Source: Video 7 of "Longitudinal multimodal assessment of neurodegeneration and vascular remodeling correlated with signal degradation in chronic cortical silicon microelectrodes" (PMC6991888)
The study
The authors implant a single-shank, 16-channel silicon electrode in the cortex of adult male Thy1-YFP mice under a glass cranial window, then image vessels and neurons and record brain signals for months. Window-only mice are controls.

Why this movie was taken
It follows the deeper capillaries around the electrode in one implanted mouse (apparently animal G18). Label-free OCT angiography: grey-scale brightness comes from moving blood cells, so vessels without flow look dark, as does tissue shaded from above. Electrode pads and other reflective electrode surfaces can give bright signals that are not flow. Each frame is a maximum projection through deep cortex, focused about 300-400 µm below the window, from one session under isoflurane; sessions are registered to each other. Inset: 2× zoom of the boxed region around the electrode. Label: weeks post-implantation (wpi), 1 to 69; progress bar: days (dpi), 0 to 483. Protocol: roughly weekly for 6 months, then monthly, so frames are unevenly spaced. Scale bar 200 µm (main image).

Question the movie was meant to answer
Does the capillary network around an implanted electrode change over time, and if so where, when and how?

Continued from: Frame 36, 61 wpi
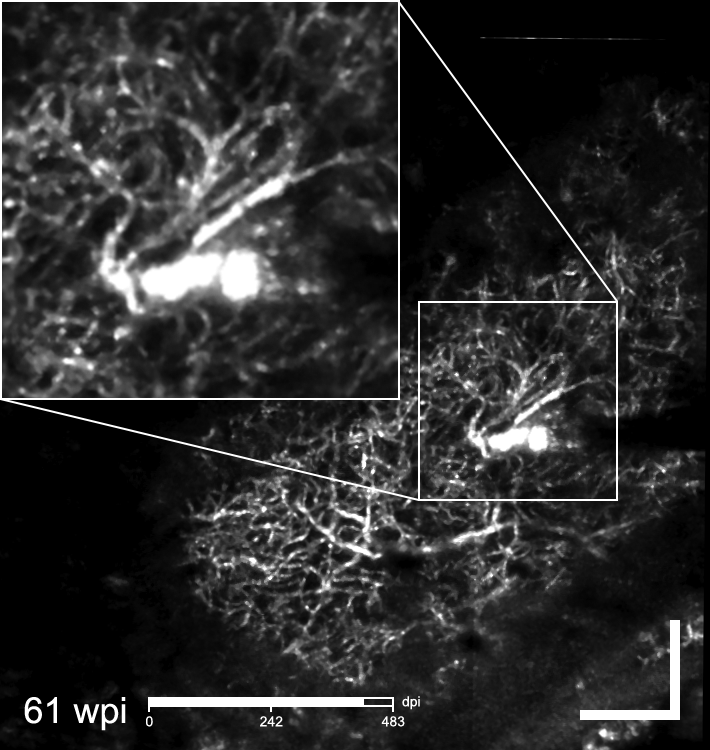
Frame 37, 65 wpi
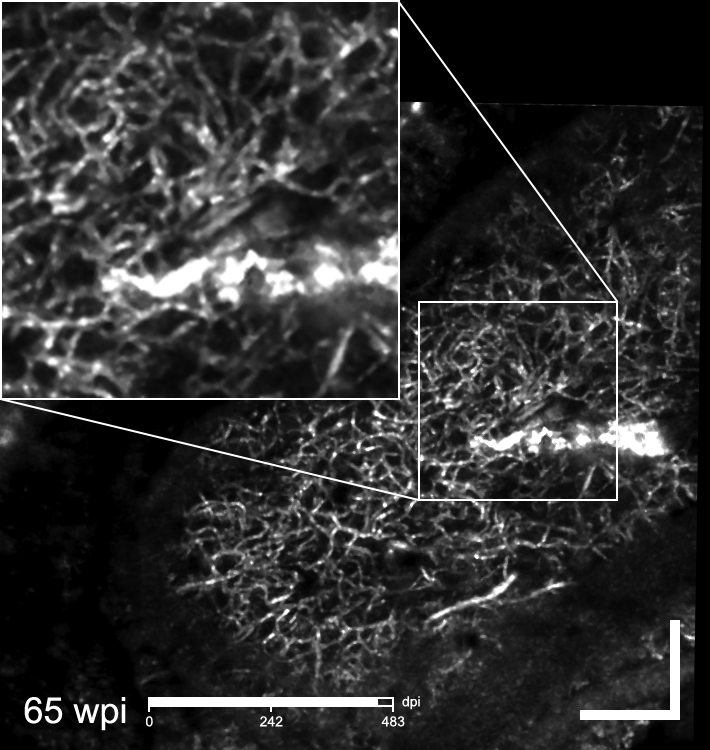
The capillary bed appears perfused over much of the cortex at 65 wpi, and a connected mesh again reaches the pads beyond the winding vessel's former bend, so the darkening at 57 and 61 wpi was not permanent loss. Its loops leave wide dark gaps, and flow stays sparse farther along the shank.

The winding vessel can no longer be traced, and the border vessel's bright stretch is gone. Stalling or regression is possible, but vessel landmarks far from the shank also stop matching earlier sessions while fine mesh sharpens there, and reflections now run much farther along the shank. A change in sampled depth or tilt is more likely than simultaneous remodelling of all these vessels.

The alignment across the shank has not been undone. Faint parallel strands remain near the border vessel's course, and although overlapping capillaries obscure the Y-branch, the dominant direction is still about 40° to the shank. The network there therefore still looks drawn out at the level now in view, though less strikingly. The pads lie almost where they were at 61 wpi, so migration has paused or slowed over these four weeks.

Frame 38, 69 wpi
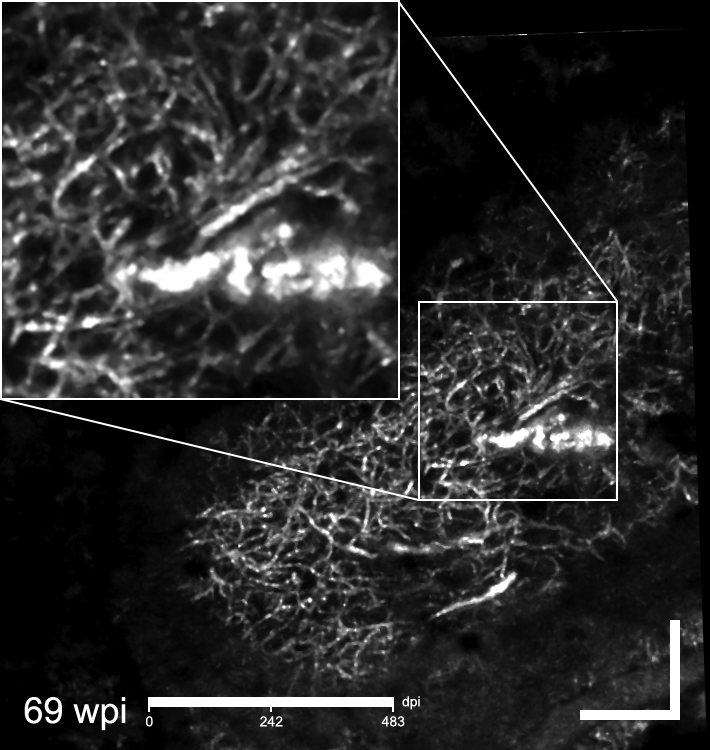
Blood flow is strong again in a long, straight vessel across the shank, where only faint parallel strands were traceable at 65 wpi. It is probably the border vessel or one of its aligned neighbours, regaining flow or being sampled better, because regression and regrowth along the same line in four weeks is unlikely. Capillaries on this side again share a clear oblique direction, so the alignment outlasts the change of view at 65 wpi. The pads have not advanced further.

On the opposite side of the shank, the mesh next to the pads thins to a few faint strands. Compression, stalling or pruning is possible, but distant thick vessels also change and the reflections shorten, so depth or tilt has probably shifted again. The winding vessel still cannot be traced.

Over 69 weeks, capillaries persist close to the electrode, with patches repeatedly fading and returning. The clearest lasting change is mechanical: the electrode migrates about 150 µm sideways, and late in the movie the capillaries behind it become elongated and aligned. Stretching of existing vessels is likely; sprouting and lasting capillary loss remain unproven.

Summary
Deep cortical neurons depend on capillaries staying perfused, because oxygen diffuses only tens of micrometres. This movie maps moving blood cells, so a stalled capillary looks the same as a lost one.

At 1 wpi, capillaries and a thicker vessel already carry flow beside the implant, with dark gaps near the shank. Part of that vessel's course matches the winding vessel followed later, which supports survival of insertion. By 10 wpi, mesh fills much of the space around the pads. The patch beyond the vessel's bend then fades at 11–16, 18–19 and, unevenly, 22–29 wpi, returning between times.

The electrode meanwhile migrates sideways. Pads and shank shadow move about 60 µm toward the winding vessel by 19 wpi, pause, then move about 95 µm more from 25 to 61 wpi. From 29 wpi a vessel persists on the side left behind; from 33 wpi capillaries there take an oblique direction, and by 49–61 wpi they are long, straight and parallel. The alignment is still present at 69 wpi.

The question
The movie answers it in large part. The network near the electrode changes, but without steady loss: flow lies close to the pads at 10, 53 and 69 wpi. Early gaps fill over ten weeks, and patches then fade and return, much of this probably from changing depth and shading. The convincing structural change is late and local: capillaries behind the migrating shank become elongated and aligned, more strongly at 61 wpi than nearly all comparable patches of distant cortex or of the window-only movie. Tissue between the pads and landmark capillaries behind them widens from about 125 to 190 µm between 29 and 61 wpi, so mechanical stretching is the likely cause. Sprouting, pruning and stalling cannot be separated. Another implanted animal in the study shows flow drop-out beside its electrode, so stretching is not the only outcome.

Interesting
1. The electrode does not stay where it was put. It moves about 150 µm across its own axis in 61 weeks, while the winding vessel shifts little over its first 25. Distant tissue also contracts, but landmarks in the window-only movie drift mostly by 30 µm or less, with some contraction there too. Confidence in the migration is high, in its cause low: scar contraction, growth under the window or pull from the fixed base could drive it. Tracking the whole shank in full volumes, with GFAP and collagen staining, would test this.

2. The capillaries lie at about 40° to the shank, neither along nor directly across the migration path. Pure pulling behind the device would favour the migration direction, so vessels may also be swept along the shank or anchored at the pads. Confidence in the alignment is high, in the mechanism moderate. Following individual branch points with plasma dye and an endothelial reporter would distinguish stretching from guided growth.

3. A capillary patch ahead of the advancing shank repeatedly fades and returns. Compression or recurrent stalling is possible, but in uninjured mouse cortex only about 0.12% of capillaries are obstructed each day and 75–80% of these reopen within 24 hours (PMC5919759), so ordinary stalls would not darken a whole patch for weeks. Sampling changes are at least as likely. Depth-matched volumes with plasma dye and labelled leukocytes would tell.

